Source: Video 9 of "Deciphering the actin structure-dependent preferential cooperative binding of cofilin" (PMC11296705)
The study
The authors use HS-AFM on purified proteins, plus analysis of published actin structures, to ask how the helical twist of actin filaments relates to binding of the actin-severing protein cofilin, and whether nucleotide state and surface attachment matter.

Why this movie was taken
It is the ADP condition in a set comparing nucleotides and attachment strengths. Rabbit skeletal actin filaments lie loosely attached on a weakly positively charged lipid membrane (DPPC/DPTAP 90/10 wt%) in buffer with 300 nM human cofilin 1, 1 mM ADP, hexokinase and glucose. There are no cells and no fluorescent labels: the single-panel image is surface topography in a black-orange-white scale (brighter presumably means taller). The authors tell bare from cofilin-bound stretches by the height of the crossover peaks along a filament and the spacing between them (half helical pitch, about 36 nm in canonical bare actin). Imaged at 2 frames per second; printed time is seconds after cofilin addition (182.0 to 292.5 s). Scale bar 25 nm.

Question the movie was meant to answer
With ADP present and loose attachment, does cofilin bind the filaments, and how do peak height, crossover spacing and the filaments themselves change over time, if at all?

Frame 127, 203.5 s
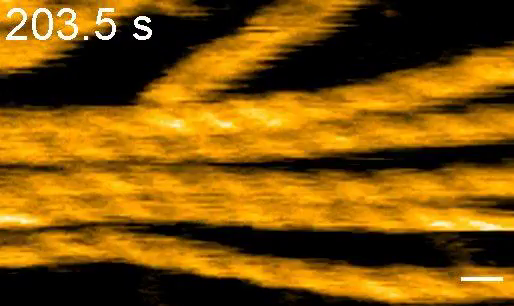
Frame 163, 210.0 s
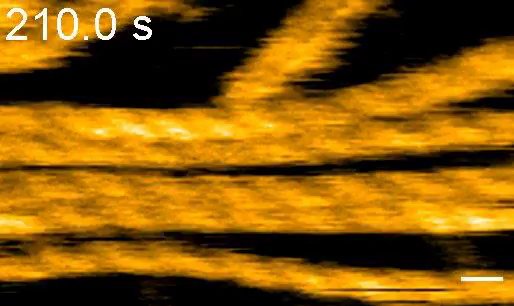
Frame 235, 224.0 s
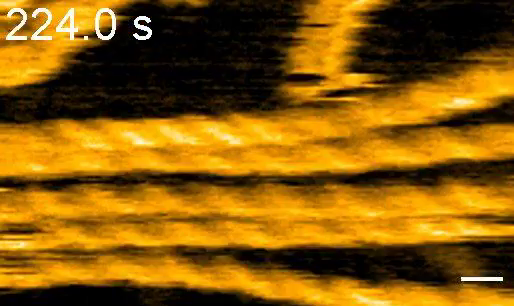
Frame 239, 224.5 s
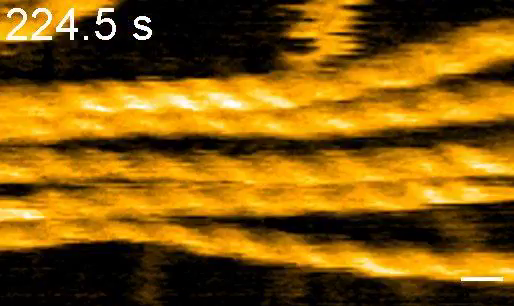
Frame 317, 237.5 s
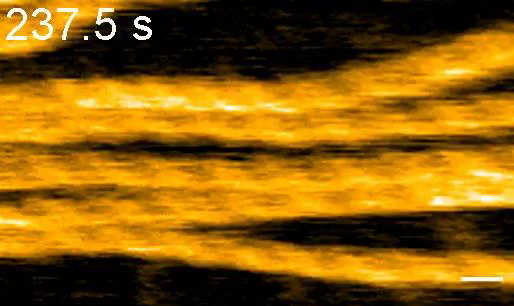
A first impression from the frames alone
One tall, overtwisted cofilin cluster grows in discrete bursts from about three to seven crests, with long pauses, first away from the splay and later at both ends. Frames: three crests at 203.5-206 s, five lasting ones from 214 s, six by 265 s and seven by 274-276 s, mostly 24-30 nm apart over about 160 nm; the bare neighbour keeps wider, lower crests. Between bursts the row holds for tens of seconds (224-259 s). Established: cofilin binding is cooperative and shortens the half pitch to about 27 nm. Inference: growth is gated one half helix at a time rather than advancing continuously, and any directional preference is not absolute. Intermediate-height crests at the growing ends may be partly filled half helices.

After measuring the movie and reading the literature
Cofilin patch on actin grows in uneven steps
On the one actin filament tracked, a patch of the protein cofilin gained four tall bumps over about 100 seconds (two, a wait of about 42 seconds, then two more), and the authors already plot the first two and have described this kind of uneven growth before.

Cofilin binds actin cooperatively, makes the filament taller and shortens its half pitch from about 36 to about 27 nm. The question was whether one cluster grows crest by crest with long rests, and whether growth is gated by half helix.

The second part cannot be settled here: it needs waits from many clusters and polarity marks, and this movie gives one tracked cluster with two waits at its left end.

The first part holds for that cluster. I removed duplicate frames (204 scans) and built a straightened kymograph. Three crests, the third of intermediate height, become five, six and seven. All four added crests rise from bare level, with midpoints at 210.4 and 212.1 s (left), 263.2 s (right) and 271.6 s (left). Before onset 0-1% of scans were tall, afterwards 74-99%. Cluster spacing is about 24-31 nm against 36.7 nm in the bare neighbour. No crest is added from about 214 to 256 s. The rises are ramps of 8-19 s, not jumps.

Not everything is tidy. The first left crest fell back almost to bare level at 211.0 s; the original third crest crept up, peaked and dipped; the last left crest dropped after 286 s.

AFM reads cofilin mainly at crossovers, so even a steady front looks stepwise. The unequal left-end waits (1.7 and 59.5 s) disfavour a uniform front of 11 equal steps and are marginal for one slow event per half helix. Pooled over both ends, the timing is not clearly non-random (p=0.07 and 0.23). Partial filling was not separated from flicker.

A crossing filament left the left side of the cluster at about 205 s and the first left crest was tall at 209 s. Its later departure from the right side was followed by no right-hand growth for about 30 s. One of two departures is not evidence of a cause.

Crest-by-crest growth with uneven waits also appears in 2 of 4 other movies, Videos 6 and 10. No comparable growth was seen in the strongly attached Video 7; Video 8 could not be scored.

Figure 8C plots this filament to about 231 s and so already shows two of the four additions. The text mentions rare two-sided growth in ADP and Table 6 lists uneven waits elsewhere. Ngo et al. 2015 described rapid, two-substep and gradual rises. What is left is the two later, unplotted additions. The finding is real but largely known.

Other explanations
1. Crests always tall but only sometimes resolved: rejected for 4 of 4 added crests (0-1% of scans tall before, 74-99% after). <2%. R0 is different: it was partly tall from the start.

2. Steps produced only by reading height at crossovers while a uniform front advances. Sampling surely contributes, so discrete crests do not prove gating. A strictly uniform front does not fit the left-end waits, but that is two waits. About 10%.

3. The crossing filament gated the left growth (steric block or torsional clamp). For: contact at x~150-200 px until 203.5 s, loose at about 204-206 s, then at x~215-290; L1 tall at 209.0 s. Against: of 2 departures (left about 205 s, right about 221-225 s) only 1 was followed promptly by growth; the second had none on the right until about 256 s. L3 had no observed trigger, and the cluster was bright under the first contact. About 7% as a real cause of the left growth.

4. Display or tip change: the image brightens at about 213.5 s, but L1 rises at 209 s, traces are corrected with the neighbour, and pitch also changes. <3%.

5. Intermediate heights: partly filled half helices or flicker between bare and tall? Not separated. Scatter during rises (11.6-17.2 grey) resembles plateau scatter (14.7-19.2), which gives no sign of flicker, but L1's return to 166 grey at 211.0 s would fit transient loss or a blurred scan.

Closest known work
Nearest: PMC4337605 (Ngo 2015, opened). Same assay: crests rise one after another, sometimes in two substeps, sometimes gradually over up to 40 s, with vacant sites proposed behind the front. It reports unidirectional growth only.

PMC11296705 (source, opened): this filament to 231 s, crest-by-crest growth, rare two-sided growth in ADP.

PMC10949937 (fascin bundles and cofilin, opened, passages): bundling slows cluster initiation and, 1.5-fold on two-filament bundles, growth; clusters favour nucleation on neighbours. Differs: fluorescence and fascin links.

PMC5505869 (opened, no matching passage, not used as evidence). PMC10599439 (abstract only): Ising model of cooperative cofilin binding.

Left as new: only that this one cluster added one crest at the right and one at the left after 231 s, with timings. That is an example of the paper's own statement about two-sided growth.

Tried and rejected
- Intermittent visibility of always-tall crests: rejected for the 4 added crests.
- Instantaneous steps: ramps of 8-19 s fit better in 4 of 4.
- Burstiness over both ends: p=0.07 and 0.23, not convincing.
- Release of the crossing filament as a general trigger: 1 of 2 departures.
- Automatic crest timing in Video 10: ridges merged and the fitted times disagreed with the kymograph, not used.
- First path tracking failed at x<45 px, repaired by extrapolation.
- Pitch-before-height order not resolved.
- Not run: a formal flicker-versus-partial-filling test, crest fits in Video 6, tracking of other clusters in this movie.

